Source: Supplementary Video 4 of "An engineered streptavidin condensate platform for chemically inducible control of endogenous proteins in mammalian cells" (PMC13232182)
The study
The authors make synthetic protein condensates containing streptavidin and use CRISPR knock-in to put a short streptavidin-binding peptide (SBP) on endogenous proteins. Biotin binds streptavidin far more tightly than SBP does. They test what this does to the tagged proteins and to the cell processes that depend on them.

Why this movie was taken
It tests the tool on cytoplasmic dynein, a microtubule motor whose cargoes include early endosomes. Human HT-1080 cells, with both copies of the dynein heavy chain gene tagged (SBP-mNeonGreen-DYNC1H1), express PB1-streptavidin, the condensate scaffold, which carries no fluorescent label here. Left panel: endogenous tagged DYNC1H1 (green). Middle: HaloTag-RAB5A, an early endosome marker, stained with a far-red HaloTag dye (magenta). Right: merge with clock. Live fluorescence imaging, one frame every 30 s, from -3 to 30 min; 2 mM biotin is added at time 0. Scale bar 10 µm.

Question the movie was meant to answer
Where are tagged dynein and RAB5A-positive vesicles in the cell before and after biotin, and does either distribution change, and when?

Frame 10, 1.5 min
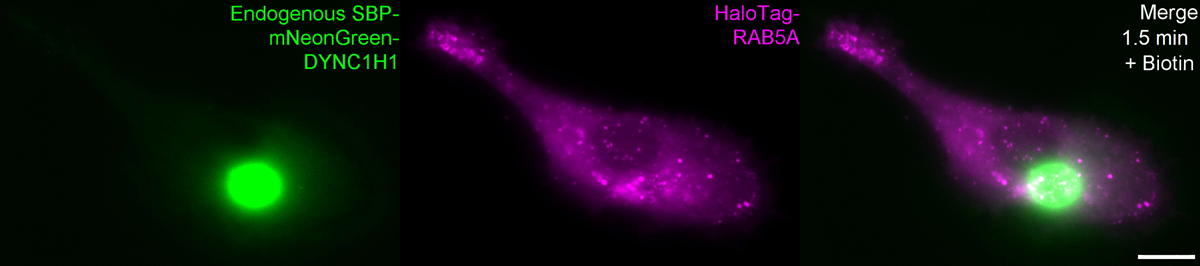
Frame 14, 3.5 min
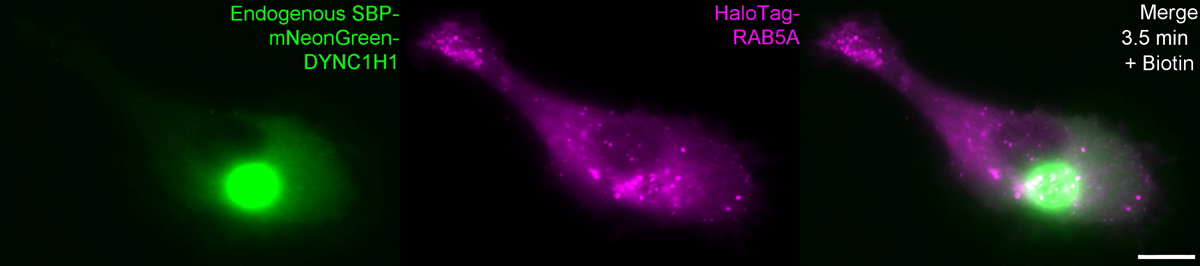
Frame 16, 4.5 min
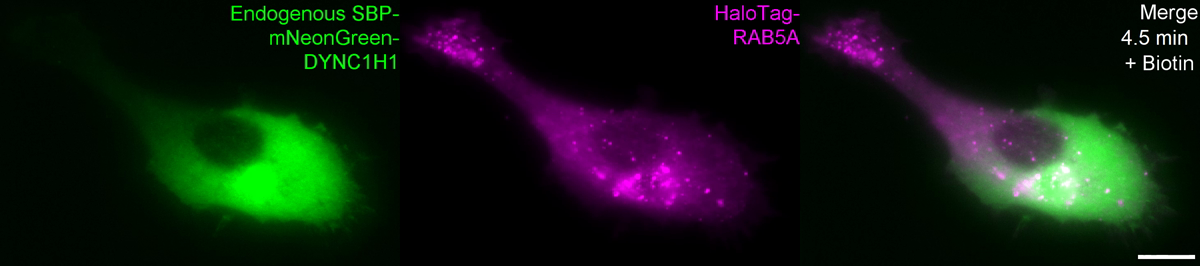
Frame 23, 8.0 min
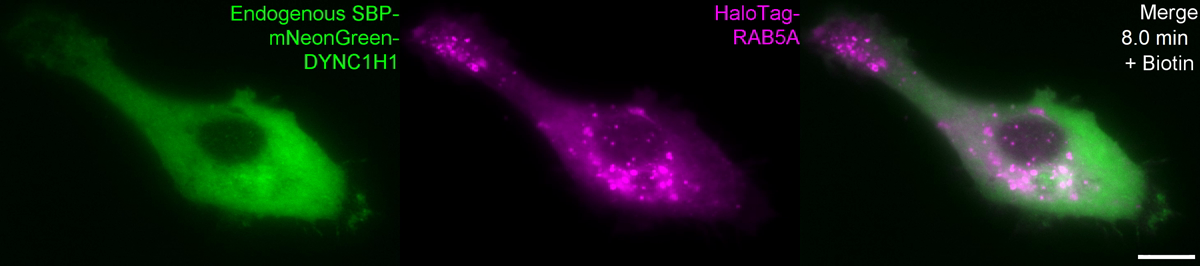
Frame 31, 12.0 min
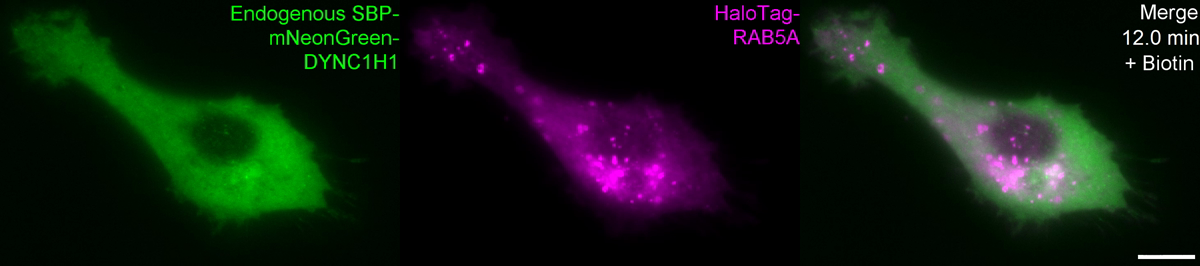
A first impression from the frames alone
Early endosomes respond place by place, following the dynein front across one cell. Seen: DYNC1H1 floods the broad end at 4-4.5 min, and outlying RAB5A puncta there thin by 5-7 min. The process tip stays crowded until about 8 min, then empties over 8-13 min as DYNC1H1 rises there. Inference: the far tip acts as a partial internal control, because it presumably receives biotin at about the same time but dynein later. This argues against a direct biotin or medium effect on endosomes, and suggests local dynein concentration limits transport. It remains one cell, and a focus change may add to the loss at the tip.

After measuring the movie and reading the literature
Endosomes leave each end after dynein arrives
In 1 human cell, freed dynein reached the far tip about five minutes after the near end and early endosomes left each end only after that, but the same near-then-far order was not seen in the 1 comparable cell with late endosomes.

Against the claim first: the order "near end clears, then far end" appears in 1 of 2 cells with a single dynein condensate. In the RAB7A cell, the near side is flooded with dynein by about 1 min, yet its few late endosomes clear only at about 4.5 min, no sooner than the far lobe. The tests that would settle cause (many cells, local release, graded dose, cofactors) cannot be run on these movies.

What is seen in the RAB5A cell is clear. Freed dynein reaches half its local level at 4.0-4.5 min in the broad end and 9 min at the far tip. Following the moving edge, the outer broad end loses its early endosomes between 4.0 and 5.5 min (3834 to 46). The tip gains signal until 6-7 min (about 12.5k) and falls to 3.5k by 13 min. Clusters cross the neck, so they move rather than fade. Fixed windows show earlier loss at the broad end, before the flood, which retraction explains at least in part; an inner band also dips at 2.5 min with little dynein.

Is the tip late only because it is far? A local test says not wholly. Tip endosomes hold their arrangement until 7.5 min (95% range 6.5-8.0), then rearrange. In the RAB7A cell, dynein is detected at the far lobe at 1.0 min and motion changes at 2.0 min (1.5-3.5). Motion follows first dynein in 2 of 2 far ends. But the lag is about 3.5 min in one and 1 min in the other, so first arrival does not set the time alone.

I therefore keep a narrower claim: at far ends, dynein arrival comes before movement and is probably needed. That dynein concentration limits transport is untested; cofactor loading or activation would fit as well. That biotin alone is not responsible is sound, but the paper already shows it with untagged and no-scaffold controls (Fig. 3e, 10 cells per group).

The paper prints this tip in Fig. 3b and the RAB7A cell in Fig. 3f; counts there and in Fig. 5h pool the whole rim at fixed times, and the passages read describe no regional order. The nearest opened work, PMC10798859, has cytosolic dynein finding endosomes by chance, which predicts waiting where dynein is absent. What is left as new is modest: waiting and leaving timed behind a release front, in one or two cells.

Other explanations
1. Geometry: the tip is farther, narrower and more crowded, so it empties later. For: narrow neck, dense cluster, slow 8-13 min tail. Against: tip motion itself changes only at 7.5 min, which needs no long travel. About 20%; contributes to clearance speed.
2. A common delay after release (activation, dynactin, adaptor or Lis1 loading) that varies by place. For: lags of 1-3.5 min and the RAB7A near side. Against: nothing; cofactors are not imaged. Compatible with arrival being needed; the most serious rival to "concentration limits".
3. Direct biotin or medium effect. Against: opposite trends at two ends; no change in untagged or no-scaffold cells (Fig. 3e). Under 3%. Equal biotin arrival is assumed, not seen.
4. Focus or bleaching. For: sharpness falls after 12 min. Against: tip puncta brighten to 7 min and reappear in the neck. Under 5%.
5. Shape change: tip spreads 80 to about 180 µm², broad end retracts. For: explains at least part of early fixed-window loss and contaminates the RAB7A near side. Against: collapse at 4-5.5 min persists in edge-following windows. About 15% for the broad end.

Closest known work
Nearest: PMC10798859 (opened, passages): in HeLa cells, dynein diffusing in cytosol binds microtubules by chance and moves endosomes in short runs when it meets them, which predicts that a place without dynein must wait. New here: only the timing of waiting and leaving after a release front, in 1 cell (far end: 2).
PMC13232182 (opened): same cell; release then inward movement, no place-by-place timing.
PMC4893161 (opened, passages): dynein is carried to axon ends by kinesin-1 so that a high local level can aid loading; dynein there does not diffuse freely. Same supply idea, neurons, no acute release.
PMC8633829 (opened, passages): model of cargo capture at dynein-enriched plus ends; theory.
PMC3167862 (opened, passages): dynein drives 85-98% of long inward RAB5 moves (abstract); not local timing.
PMC7737607 (opened, passages): early endosomes use dynein and KIFC1 in opposition, so dynein may not be the only control.
PMC12234719 (opened, passages): condensate cargo released locally by light; other cargo.
PMC10896695 (abstract only): dynein and dynactin reach axon tips separately; supports the cofactor rival.

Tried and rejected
Tests the claim needs. Run: dynein timing by place; edge-following clearance; motion onset at the far end; second dynein cell. Came out against: near-before-far order in the RAB7A cell. Could not be run: many cells; local release; graded dynein dose; cofactor imaging; movies of untagged cells (only bar graphs exist).
Corrected: an earlier draft said tip endosomes move just as dynein becomes detectable; it is detected at 4.0 min and motion changes at 7.5.
Rejected measures: fixed windows at the broad end; diffusion fit, rms 0.22; correlation in the main broad end and perinuclear area, low or noisy, with a perinuclear dip at 3 min; RAB7A near-side correlation; RAB7A left edge-following window, contaminated by retraction. KIF5B/RAB6A is not a repeat: tail puncta rise at about 6-8 min though KIF5B there plateaus near 4 min, as travel from the Golgi would give. A half-rise table for RAB7A failed with an error. Eight searches, limited to openly licensed titles and abstracts.

